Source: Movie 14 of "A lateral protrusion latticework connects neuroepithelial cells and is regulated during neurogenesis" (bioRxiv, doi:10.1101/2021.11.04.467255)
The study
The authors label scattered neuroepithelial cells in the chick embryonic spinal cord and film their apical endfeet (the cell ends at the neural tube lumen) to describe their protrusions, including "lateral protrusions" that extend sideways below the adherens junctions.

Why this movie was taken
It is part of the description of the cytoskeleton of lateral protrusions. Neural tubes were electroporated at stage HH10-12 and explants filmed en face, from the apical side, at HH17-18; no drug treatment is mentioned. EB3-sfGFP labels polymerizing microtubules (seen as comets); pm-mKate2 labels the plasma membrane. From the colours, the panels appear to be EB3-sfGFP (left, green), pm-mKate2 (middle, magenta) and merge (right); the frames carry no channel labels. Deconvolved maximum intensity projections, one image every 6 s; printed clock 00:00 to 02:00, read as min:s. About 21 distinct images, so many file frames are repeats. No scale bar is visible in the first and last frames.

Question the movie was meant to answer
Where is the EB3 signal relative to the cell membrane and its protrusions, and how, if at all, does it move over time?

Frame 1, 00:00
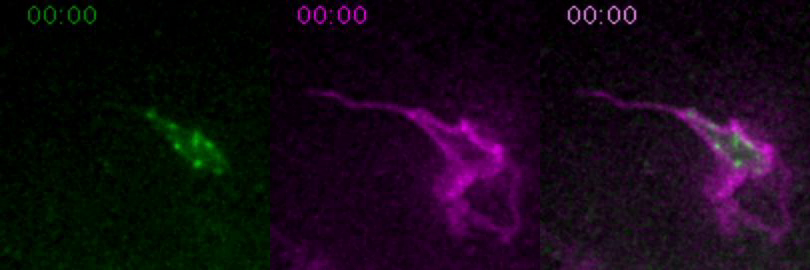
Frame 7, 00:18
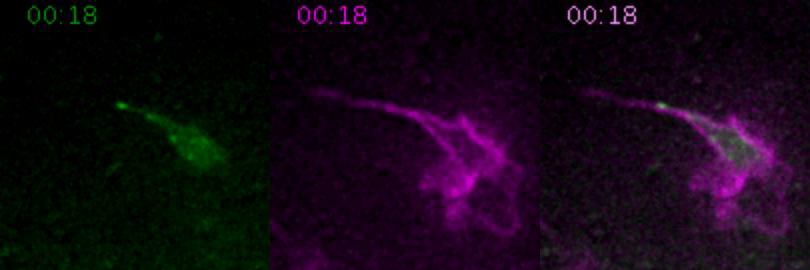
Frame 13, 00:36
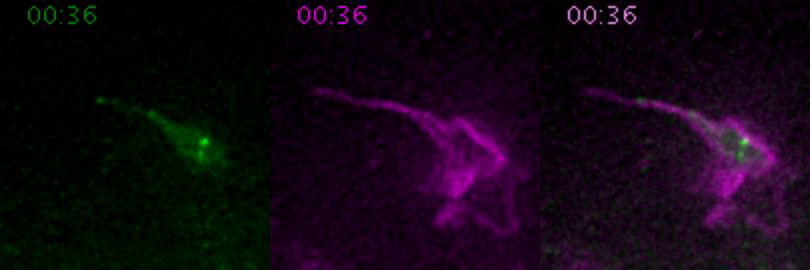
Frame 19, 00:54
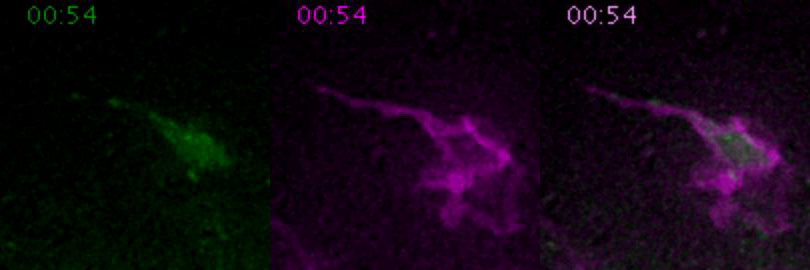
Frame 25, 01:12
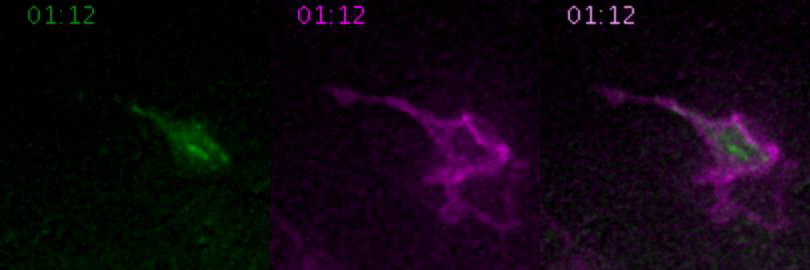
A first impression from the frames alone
Successive growing microtubule ends slow and dim in the same stretch of the process. Seen: the first EB3 comet takes shorter steps and dims just short of midway (00:36-00:48). The comet about a third of the way out at 00:54 makes a long step, then shortens its steps and is barely detectable about two-thirds of the way out by 01:12. The comet entering at 01:12 takes two long steps, almost vanishes past midway at 01:30, then reappears at 01:36 and continues to near the tip. The notes treat each dimming separately, but together they suggest a shared zone. Inference: the process may contain a local constriction, crosslinked actin, an organelle or a MAP-rich segment that slows plus ends and depletes EB3. A fixed dip of the process out of the imaged volume would explain the dimming but not the slowing so easily.

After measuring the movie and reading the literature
Microtubule tips slow and dim, no shared place
In one long protrusion of one chick neural tube cell, four growing microtubule ends slow or dim at different places, so a shared slow spot is not supported, and in three of the four the signal is weaker after shorter steps, as the known link between growth and EB3 would predict.

Growing microtubule ends run from an apical endfoot out along one long lateral protrusion. The first reader proposed that successive ends slow and lose EB3 in one mid-to-distal stretch. The decisive test, many comets in several protrusions at faster frame rates, cannot be run: there are four comets and 23 steps in one process, and no second EB3 movie.

The events themselves are real in 3 of 3 cases. Comet A takes 4-6 px steps and dims at 30-48 s; B takes two long steps, then shortens and dims; C is close to noise at 90 s and bright again at 102 s. The fourth comet, D, stalls nearer the base.

The shared zone is not supported. A scan for a common slow window gave p between 0.52 and 0.94. It would have found a one-third-speed zone in 98% of simulations but a half-speed zone in only 50%, so a mild zone remains possible. B is brightest where A fades, and A's short steps also occur at x=120.

Slow and dim do go together. In 3 of 4 comets, brightness follows the step just taken; in A, the longest track, it hardly does (rho 0.18). Pooled within comets rho is 0.60 (two-sided p 0.0065), or 0.54 (p 0.019) with position removed. Dropping B and removing position leaves 0.38 (p 0.17), and without centring by comet the pooled correlation is 0.29 (p 0.18). Cultured cells show the same preceding-interval relation for EB-3 comet length, and equally erratic speeds. I infer, but have not shown, that recent growth sets part of the EB3 signal here. A's fading more probably includes depth or distance from the base, since EB3 and membrane fall together in A (0.68) but not in B (-0.14).

Some evidence favours the first reader. Brightness falls with distance from the base (rho 0.64). B and C, 2 of 3 comets reaching that far, halve in speed beyond x~97, and both have low EB3 at x=81-84 where membrane is bright. Tip retraction overlaps in time. But this was tested after seeing it (p 0.007; 0.13 with A), C's identity across 90 s is uncertain, and D stalls elsewhere.

The paper uses this cell for base-to-tip movement. Fig 5B shows A dim at 54 s without comment, and Fig S2A, where comets travel as far as the membrane, speaks against a complete barrier. I found no comet speed or position plot. The finding is largely ordinary.

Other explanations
1. Fixed local obstacle, constriction, dense actin or MAP-rich stretch (first reader). For: B and C (2 of 3) slow beyond x~97 and have low EB3-to-membrane ratios (0.33, 0.32) at x=81-84. Against: A does not slow overall, B is brightest at x=94, D stalls before it, scan p>=0.52. Half-speed zone not excluded (power 50%). About 10%. Its mechanism is untested in this movie.
2. Distal slowdown linked to tip retraction: the tip shortens from about 54 s and distal membrane (x 65-82) rises from about 35 to 55-60. For: B and C slow then, A mostly ran before. Against: two comets, post hoc; D, also in the retracting phase, stalls proximally at x~114; the tip moves only about 3 px while C slows. About 15%.
3. Process tilts or leaves the stack. A steep tilt would also shorten projected steps. For: EB3 and membrane fall together in A (rho 0.68) and less clearly C (0.49). Against: not in B (-0.14) or D (-0.32); membrane is bright where B and C are dim; a 10-section, 5 um stack is the stated default. About 10% as main cause; it may add to A's fading.
4. Identity errors (a caveat, not exclusive): C may end at 90 s, with the 96 s peak a new comet, about 25%; A's 54 s peak follows a 14 px step, though the authors mark it as the same comet. Removing both links keeps the coupling.
5. Noise and compression affect positions of peaks below about 20.

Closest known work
Nearest: PMC8606533 (opened in part). In cultured HT-1080 cells EB-3 comet length correlates with growth velocity in preceding, not subsequent, intervals; instantaneous velocities vary as much as their mean (13.9 +/- 16.3 um/min) and do not correlate in successive intervals. Same: signal follows the preceding step and speed is erratic. Differs: they measure comet length at 0.5 s with EB-3 decoration about 2-2.5 s; here peak brightness at 6 s, which is coarser than that time. What is left as new: only that this is seen in a neuroepithelial lateral protrusion, in one process.
PMC8995095 (source paper, opened in part): directionality only. PMC2717962 (opened in part): EB1 comets by proximal, middle and distal neurite region, about event number and mean rate (0.2-0.36 um/s). PMC5383399 (opened in part): KIF21B slows or pauses microtubule growth, stalling at the periphery when overexpressed; a possible mechanism, untested here. PMC5312526, PMC3741187, PMC11789279 opened at search words, no matching result. PMC6669925, abstract only: microtubule-free actin patches in dendrites.

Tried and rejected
Arc length from the traced ridge (the trace switches branch at the base in some frames); x was used. Shared slow-window scan, four widths, with power check: nothing. Hand-drawn zones: no clear minimum. Speed against x and time: none. Membrane cross-correlation for shaft motion: erratic, unusable, so flow of the shaft is untested. Pooled raw brightness against preceding step without centring by comet: rho 0.29, p 0.18, not significant. B-and-C-only slowdown: post hoc. Literature searches found no fixed slow zone in a protrusion.

